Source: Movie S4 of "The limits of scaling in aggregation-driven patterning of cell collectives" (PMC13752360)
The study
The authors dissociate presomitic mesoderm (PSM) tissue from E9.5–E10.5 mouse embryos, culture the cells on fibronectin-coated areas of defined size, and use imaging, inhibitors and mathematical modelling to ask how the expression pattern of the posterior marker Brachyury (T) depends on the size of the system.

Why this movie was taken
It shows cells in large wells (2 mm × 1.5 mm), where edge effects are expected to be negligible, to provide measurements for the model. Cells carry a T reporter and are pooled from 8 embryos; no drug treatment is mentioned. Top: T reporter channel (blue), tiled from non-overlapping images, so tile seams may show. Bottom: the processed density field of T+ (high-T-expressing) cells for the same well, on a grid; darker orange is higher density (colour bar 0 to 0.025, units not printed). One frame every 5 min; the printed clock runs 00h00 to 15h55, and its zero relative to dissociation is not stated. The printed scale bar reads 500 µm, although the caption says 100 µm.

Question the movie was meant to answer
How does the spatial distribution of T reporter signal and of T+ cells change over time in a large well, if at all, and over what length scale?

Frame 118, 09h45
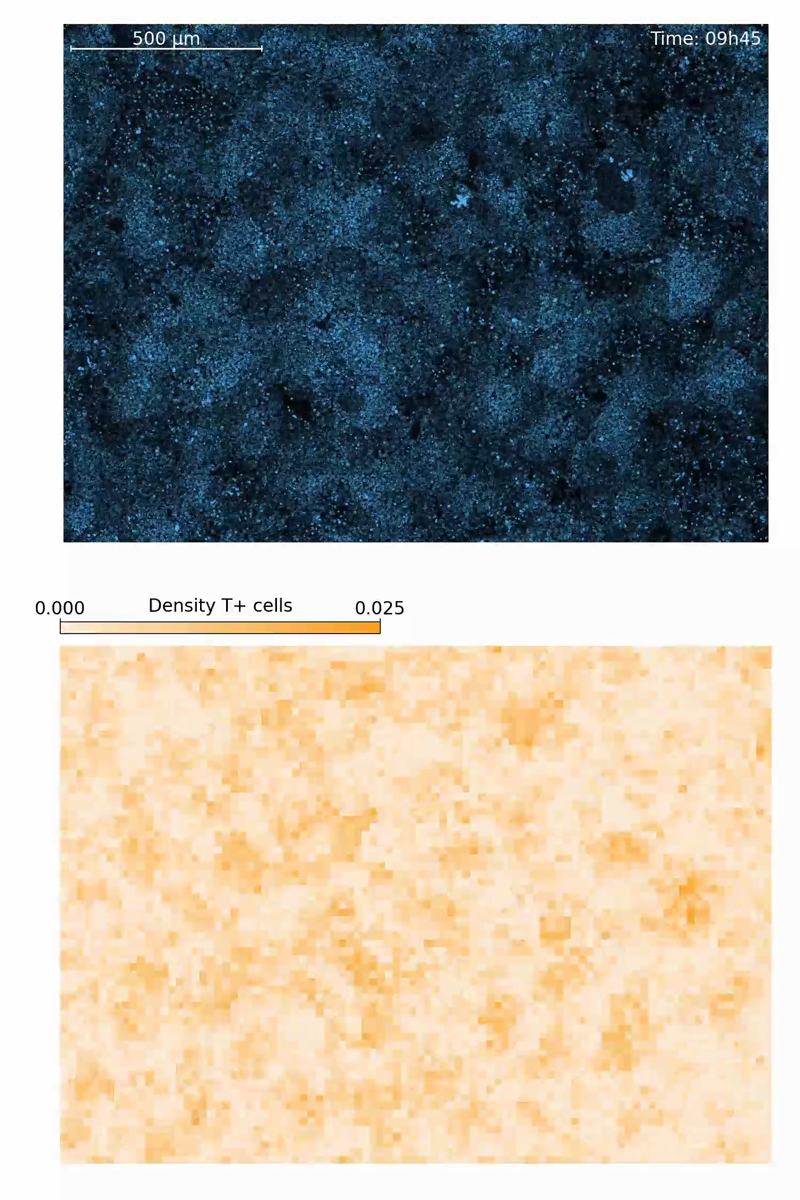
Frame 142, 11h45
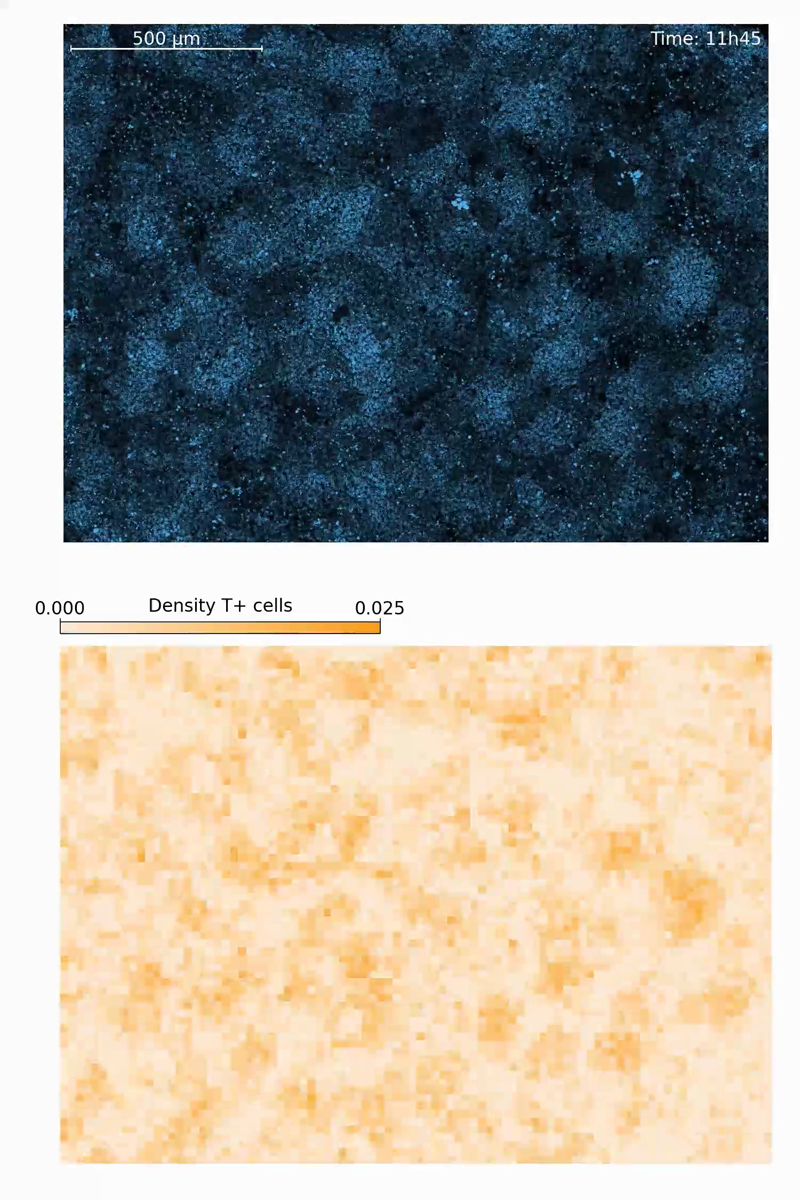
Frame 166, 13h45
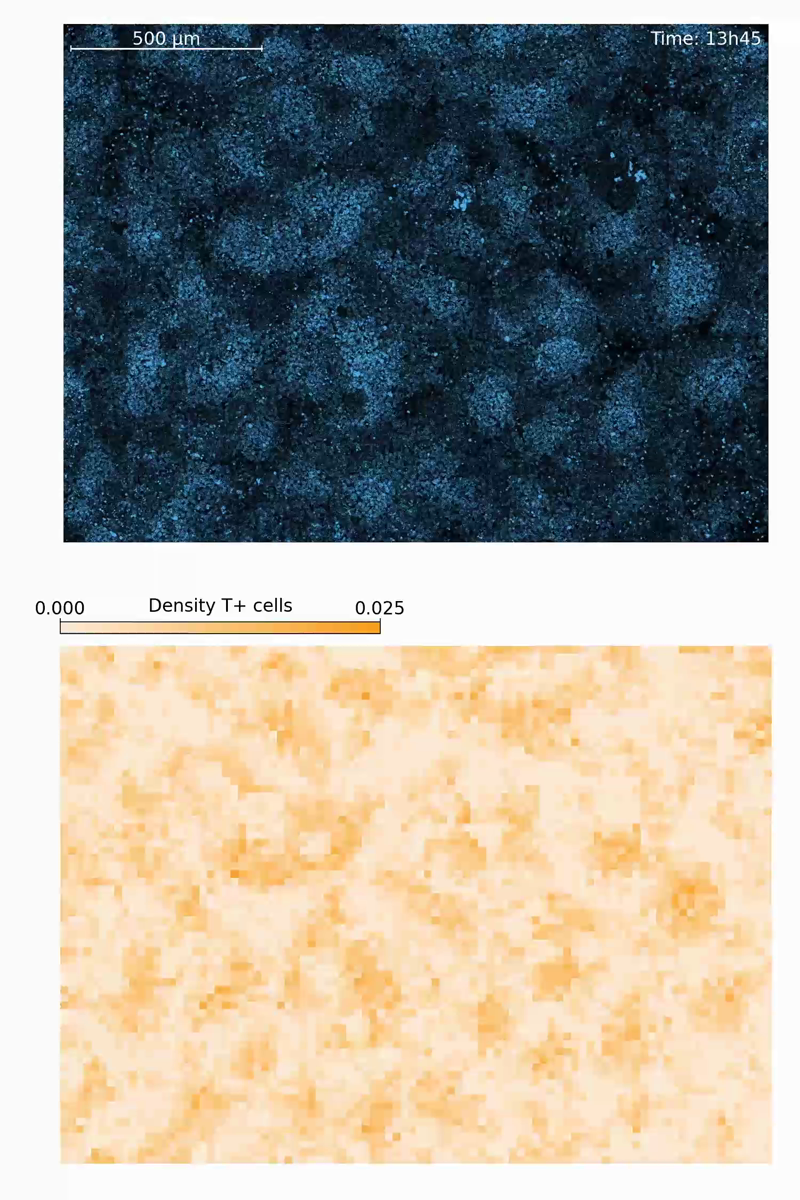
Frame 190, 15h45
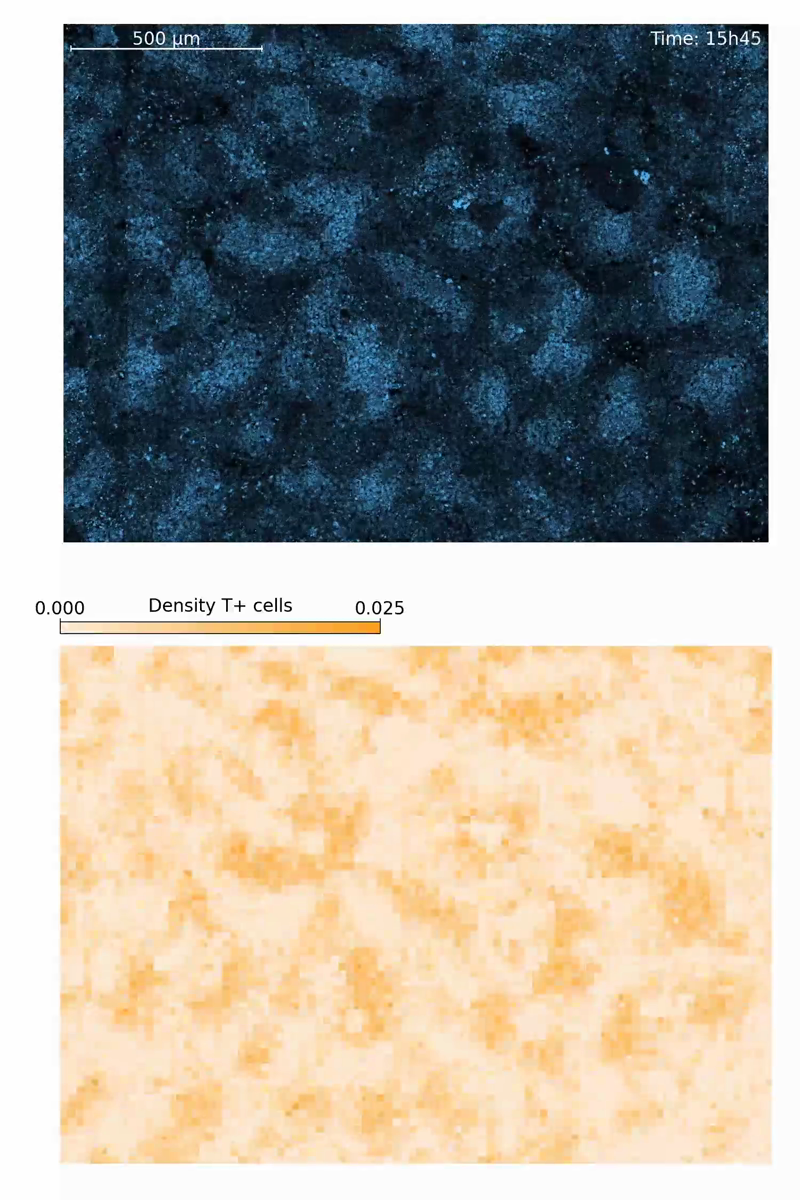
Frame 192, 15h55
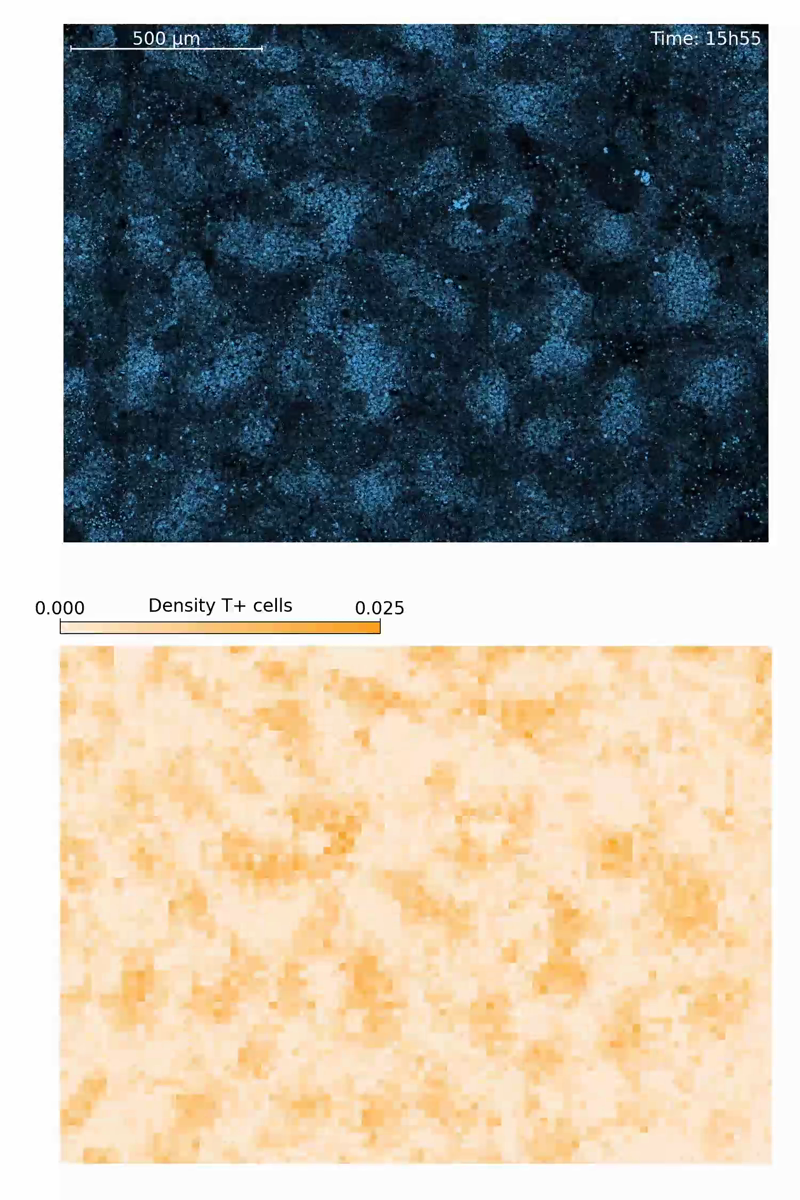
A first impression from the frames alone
The largest T+ territory hollows out, then opens into a notch. The frames show a roughly 400 µm long T+ territory gaining a T-low core of about 60-80 µm from about 12h40, ringed by T+ cells until about 14h30. The ring then thins on its upper side and becomes a deep notch between two still-joined lobes by 15h00-15h45. Reporter and density field both show the core. Inference: domains above a size limit may lose T at the centre, where a secreted inhibitor would accumulate or a sustaining signal run short, and so begin to split. Centre loss in oversized domains would be relevant to size-dependent patterning. The core lies at a saddle that was dimmer earlier, so incomplete fusion of two old patches is a strong alternative.

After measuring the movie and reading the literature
One joined patch darkens inside, then notches
In one patch of Brachyury-positive mouse cells in one well, a dim core deepened and opened into a notch, most likely because a weak spot between joined lobes sharpened, but the cause was not tested and nothing shows that patch size is the trigger.

What could not be tested comes first. The movie has no total-nuclei channel, individual cells were not tracked, both attempts to simulate the published model failed, and no figure or SI page was accessible. Cause is therefore inference.

What is seen, in one territory of one well: a T-low core deepens and opens upward. Core reporter falls from 67 at frame 131 to 47 at frame 191 while the ring goes from 83 to 90. The core is about 50-64 µm across just before opening, enclosed to frame 177 and open by frame 181. The lobes remain joined at the end. A tile seam crosses it but is too weak and the wrong shape. The core is as bright as ordinary T-low tissue, with ordinary band-pass texture for its brightness, so T-low cells are likely but not shown.

Two measurements pull in different directions. The authors' density field already has a low there at frames 94 and 118, before the reporter core, which favours an old weak spot between lobes; but that ring score is biased and uncalibrated. Against it, the same site was bright in the reporter at frames 51-81, at the 82nd-85th percentile, and the flattened reporter core stays near the well mean until frame 142, then drops to 0.66 with little change in density. So T signal was lost there late, possibly in place. Flow shows no significant outward motion, but the test is weak on compressed video.

The size-limit idea is not supported. At frame 161, 1 of 17 measured territories has a dim centre. It is one of three above 50 thousand µm2, and the other two have centres about 20% brighter than their mid-zone; none of 14 smaller ones is dim-centred. That split leans slightly towards size, but one positive cannot show a threshold, and small enclosed lows also occur in territories of 16-33 thousand µm2. The territory is not clearly the largest.

0 of 4 other movies inspected shows a clear counterpart; none is a large well. The source text reports joining, long-lived multispot states and late loss of T in some cells, but no core or notch. PMC4752819 describes T-high centres in the same assay.

Verdict: a real single event, most simply a weak saddle between joined lobes sharpening and opening (about 60%). Nuclear tracks across the saddle would separate cell departure from loss of T.

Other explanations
Size-limited central loss of T: about 0.12. For: the only dim-centred territory is among the three above 50 thousand µm2 (1 of 3) and none of 14 smaller ones measured at fr 161 is (0 of 14); reporter falls at a once-bright site; no outward flow (about -0.02 µm/min, 8th-16th percentile after fr 147, not significant; a synthetic 0.12 was recovered as 0.11, but on noise-free warping). Against: 2 of the 3 large ones have bright centres (inner/mid 1.19-1.20); small enclosed lows also occur in territories of 16-33 thousand µm2. One positive cannot show a threshold.

T-negative cluster, dead cells or raised body in the patch: about 0.15. For: smooth dark bodies occur elsewhere, one beside bright debris and later ringed; a bright speck sits at the core edge; raw texture in the core is below the one gap compared (10.7 against 16.6). Against: band-pass texture is at the 61st-85th percentile of equally dim pixels, against 4-15 for two bodies and 19-43 for a third. That measure may include light from the ring.

Tile seam or compression: about 0.03; too weak and the wrong shape.
Other: about 0.10.

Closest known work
Nearest opened: PMC13752360, the source paper. Same movie; multispot patterning, merging, and late loss of T in some cells. Left as new: one unmentioned example of a joined territory dimming at an inner saddle and notching, with unknown cause.
PMC4752819 (opened, passages only): randomised PSM cells form multiple foci, T highest at each centre; the passages read describe no T-low core or splitting.
PMC10858835 (abstract opening only): multi-peaked aggregation states as long transients; theory, one dimension.
PMC12621816 (abstract opening only): two-population model of gastruloid polarity; no matching observation seen.

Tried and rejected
Phase-correlation drift check (uninformative). First hole count crashed, redone; counts depend on threshold and border regions, so no rate is claimed. Density sampling with a wrong offset replaced by registered sampling. Flow: no significant radial motion. Two model simulations failed: no conclusion. The 40-call budget is used, so the missing tests (density before fr 94, random-position null for the ring score, chance rate of cores) were not run. My first draft said the valley was 'never filled' and the core 'misdated'; a check and a check contradict both, and they are withdrawn.

